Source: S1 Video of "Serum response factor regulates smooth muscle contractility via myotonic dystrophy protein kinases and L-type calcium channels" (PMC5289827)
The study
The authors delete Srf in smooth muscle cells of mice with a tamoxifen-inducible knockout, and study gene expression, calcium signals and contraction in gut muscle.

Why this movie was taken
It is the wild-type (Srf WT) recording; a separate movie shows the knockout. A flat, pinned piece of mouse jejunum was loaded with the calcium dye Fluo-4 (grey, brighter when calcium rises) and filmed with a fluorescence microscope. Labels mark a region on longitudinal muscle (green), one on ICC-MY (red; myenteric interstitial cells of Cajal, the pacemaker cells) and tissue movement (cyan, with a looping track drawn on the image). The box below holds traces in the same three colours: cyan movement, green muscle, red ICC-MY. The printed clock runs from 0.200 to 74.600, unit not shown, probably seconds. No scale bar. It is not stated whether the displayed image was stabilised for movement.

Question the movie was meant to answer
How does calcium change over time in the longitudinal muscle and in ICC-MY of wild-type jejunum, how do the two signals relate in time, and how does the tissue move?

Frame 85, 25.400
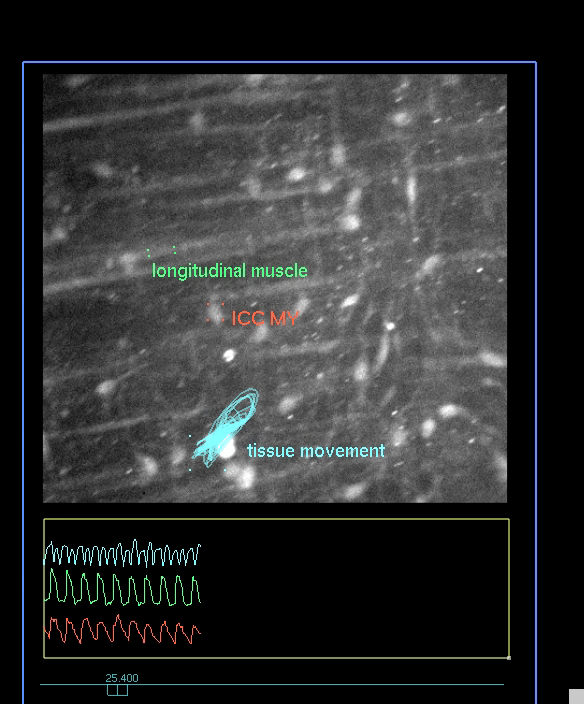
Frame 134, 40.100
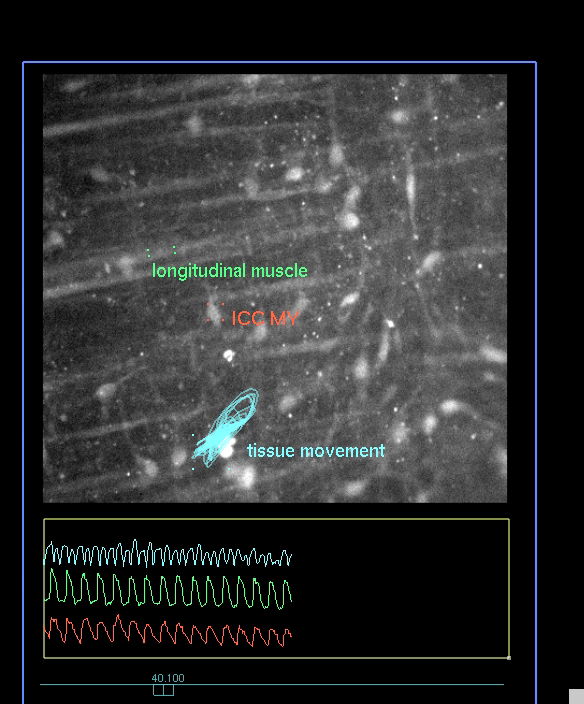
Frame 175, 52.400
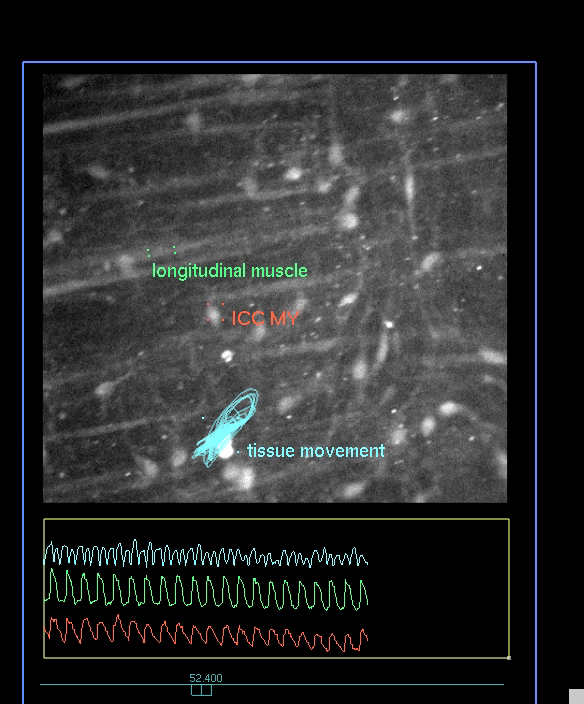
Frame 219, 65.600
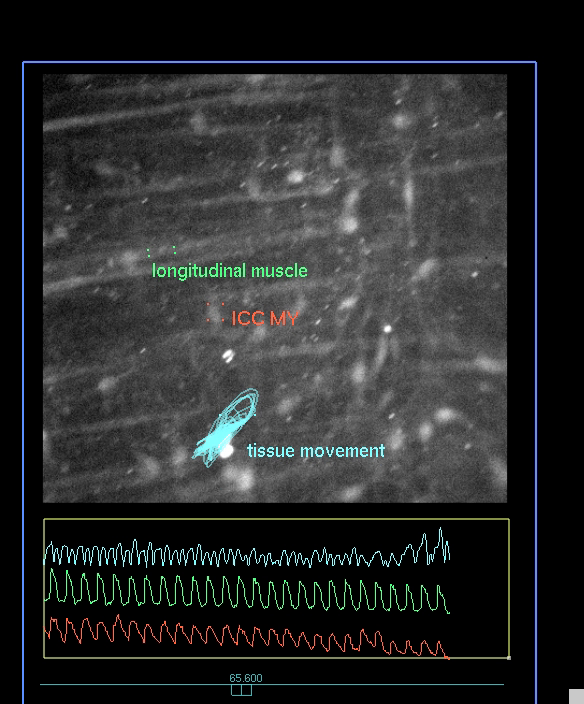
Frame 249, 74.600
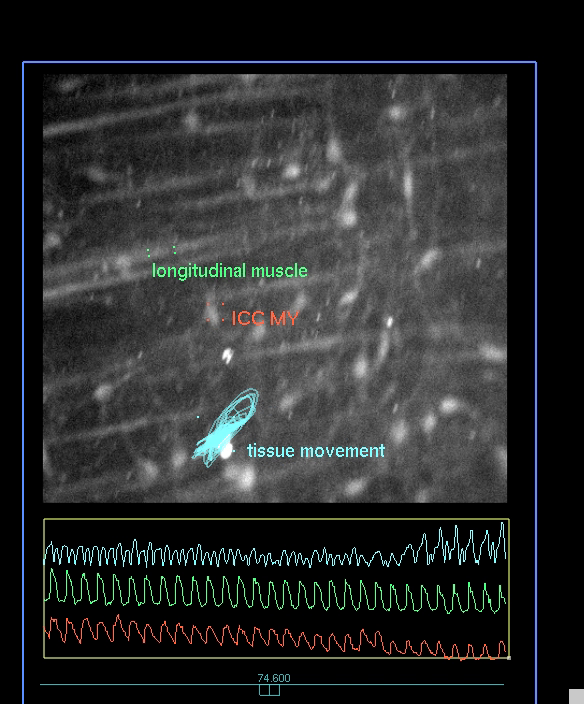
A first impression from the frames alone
Two places in one sheet move differently: across-fibre swing grows at the edge while the tracked point's swing shrinks. Seen: in the kymograph the edge fibre returns to about the same rest position each cycle, but its across-fibre excursion becomes visibly larger and more peaked from roughly frames 100-110 onward. Over frames 85-195 the movement trace at the tracked point shrinks. The change in motion therefore seems to begin earlier and more gradually than the obvious switch after about frame 200. Inference: the pattern of strain is redistributed across the sheet, perhaps because circular muscle is recruited more or neighbouring tissue pulls differently, rather than the sheet simply losing and regaining force. The display seems only locally stabilised, so the edge excursion may be motion relative to the tracked region, and the kymograph reports only one direction.

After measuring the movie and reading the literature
Gut sheet slides less but keeps deforming
In one film of living mouse gut, the whole field slid along its fibres less and less for about a minute, yet the tissue inside it still stretched by about 3% per beat and turned more, so the 'growing swing at the edge' is an effect of a stabilised picture plus a real but small change in local deformation.

The first reader saw a bright structure at one side of the field swing further across the fibres from about frame 100 while the plotted tissue movement shrank, and suggested that strain is redistributed across the sheet.

The contrast between two places fails its own test. The film is stabilised on the tracked region: a dark camera-fixed spot moves exactly opposite to the cyan box (slope -1.00). Once the stabilisation is undone, along-fibre swing falls at 19 of 19 landmarks, and the 'edge' patch moves less along x than the tracked point in 29 of 29 beats. Both places surge across the fibres after frame 200. The cyan trace is roughly a distance from a mid-position, and the 'edge' is only the border of the camera view.

A smaller finding remains. Relative to the anchor, the patch's swing grows from 7.1 to 10.6 to 13.6 pixels per beat, with significant growth at 10 of 13 right-hand landmarks and little or none on the left. An affine fit attributes this to rotation, 22 to 31 to 37 milliradians, and shear; 11 of 12 middle beats rotate more than any early beat. Beats are not independent, and the most cautious test gives p = 0.043, its smallest possible value. Along-fibre strain persists near 3% and is unrelated to bulk translation, but rotation rises as translation falls (rho -0.87) and across-fibre strain falls with it (rho 0.78), so deformation and translation are not independent overall. Falling across-fibre strain also argues against more circular contraction inside the field.

The fibres are longest after calcium rises, and that moment moves later, from 0.62 to 1.18 s (29 beats, rho 0.85). I infer that surrounding muscle tows the patch and that its timing or balance drifts. This is untested: the surroundings, pins and tension are out of view. A changing delay across the field could contribute, since bulk velocity explains up to 60% of the patch's late residual. Calcium-onset order shows no detectable change.

It is one recording. The only other movie, the knockout, shows falling bulk motion without rising rotation and is not a replicate. The source paper reports stabilisation and plots one movement trace per genotype. Passive dragging of gut wall is already described (PMC5900429), and drifting contraction phase is known in mouse intestine at larger scale (PMC7494877). For this film, the lesson is that the single-point movement trace does not measure local contraction. Distances are display pixels, and times assume the clock is in seconds.

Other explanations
1. Edge swings more while tracked point swings less. FOR: the display and cyan trace. AGAINST: 19 of 19 landmarks lose raw swing together. 3%.
2. More circular-muscle recruitment inside the field. FOR: across-fibre translation about doubles after frame 200. AGAINST: across-fibre strain inside the field falls in every leave-one-out fit. 10% locally; outside the field it is untested.
3. Tracking, bleaching or focus artefact. FOR: brightness falls. AGAINST: match 0.96-0.99; anchor landmarks flat; odd, even, left and right landmark sets all show rising rotation. 7%.
4. Motion reaching the patch with a delay, so part of the residual is bulk velocity times delay. FOR: 57-60% of residual y variance late. AGAINST: residual grows while bulk motion falls, so a fixed delay fails; the delay would have to change. 25% as a main contributor, overlapping with outside pulls.
5. Changed calcium spread across the field. FOR: fundamental-phase lag in the lower band shrinks 0.41, 0.19, 0.10 s. AGAINST: half-rise lags unchanged; may be transient shape. 10%.
6. Slipping pin or relaxing sheet. Not testable here. 20%, overlapping with the preferred cause.

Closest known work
PMC5900429 (opened in passages) is nearest: contraction draws or pushes adjacent wall, giving 'spurious' movement, and circular contraction can passively lengthen longitudinal muscle; strain rate is preferred to displacement. Same principle. Left as new: only one small-field calcium recording in which translation and local deformation follow different slow courses.
PMC4280886 (opened in passages): landmark-tracked non-rigid motion with Fluo-4 calcium in uterine muscle. Same approach, different organ and question.
PMC7494877 (opened in passages): waxing and waning contraction and drifting phase in CD-1 mouse small intestine, measured as diameter over centimetres. A possible, untested cause.
PMC10703907 (opened by keyword, no passage returned): whole mouse intestine, both layers tracked; known from its abstract only.

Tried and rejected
Movement trace as speed: r = -0.08 at zero lag, replaced by distance from a mid-position. White specks as camera-fixed markers: they stay nearly fixed with the tissue in the stabilised display; the dark spot is the valid marker. First box tracking missed large late moves; redone. Landmark 'tr' overlaps the drawn track and was left out of the strain fit. Changed calcium spread was not supported by half-rise lags. My earlier wording that local deformation does not follow bulk translation was too wide: it holds for along-fibre strain only; rotation and across-fibre strain do follow x translation.

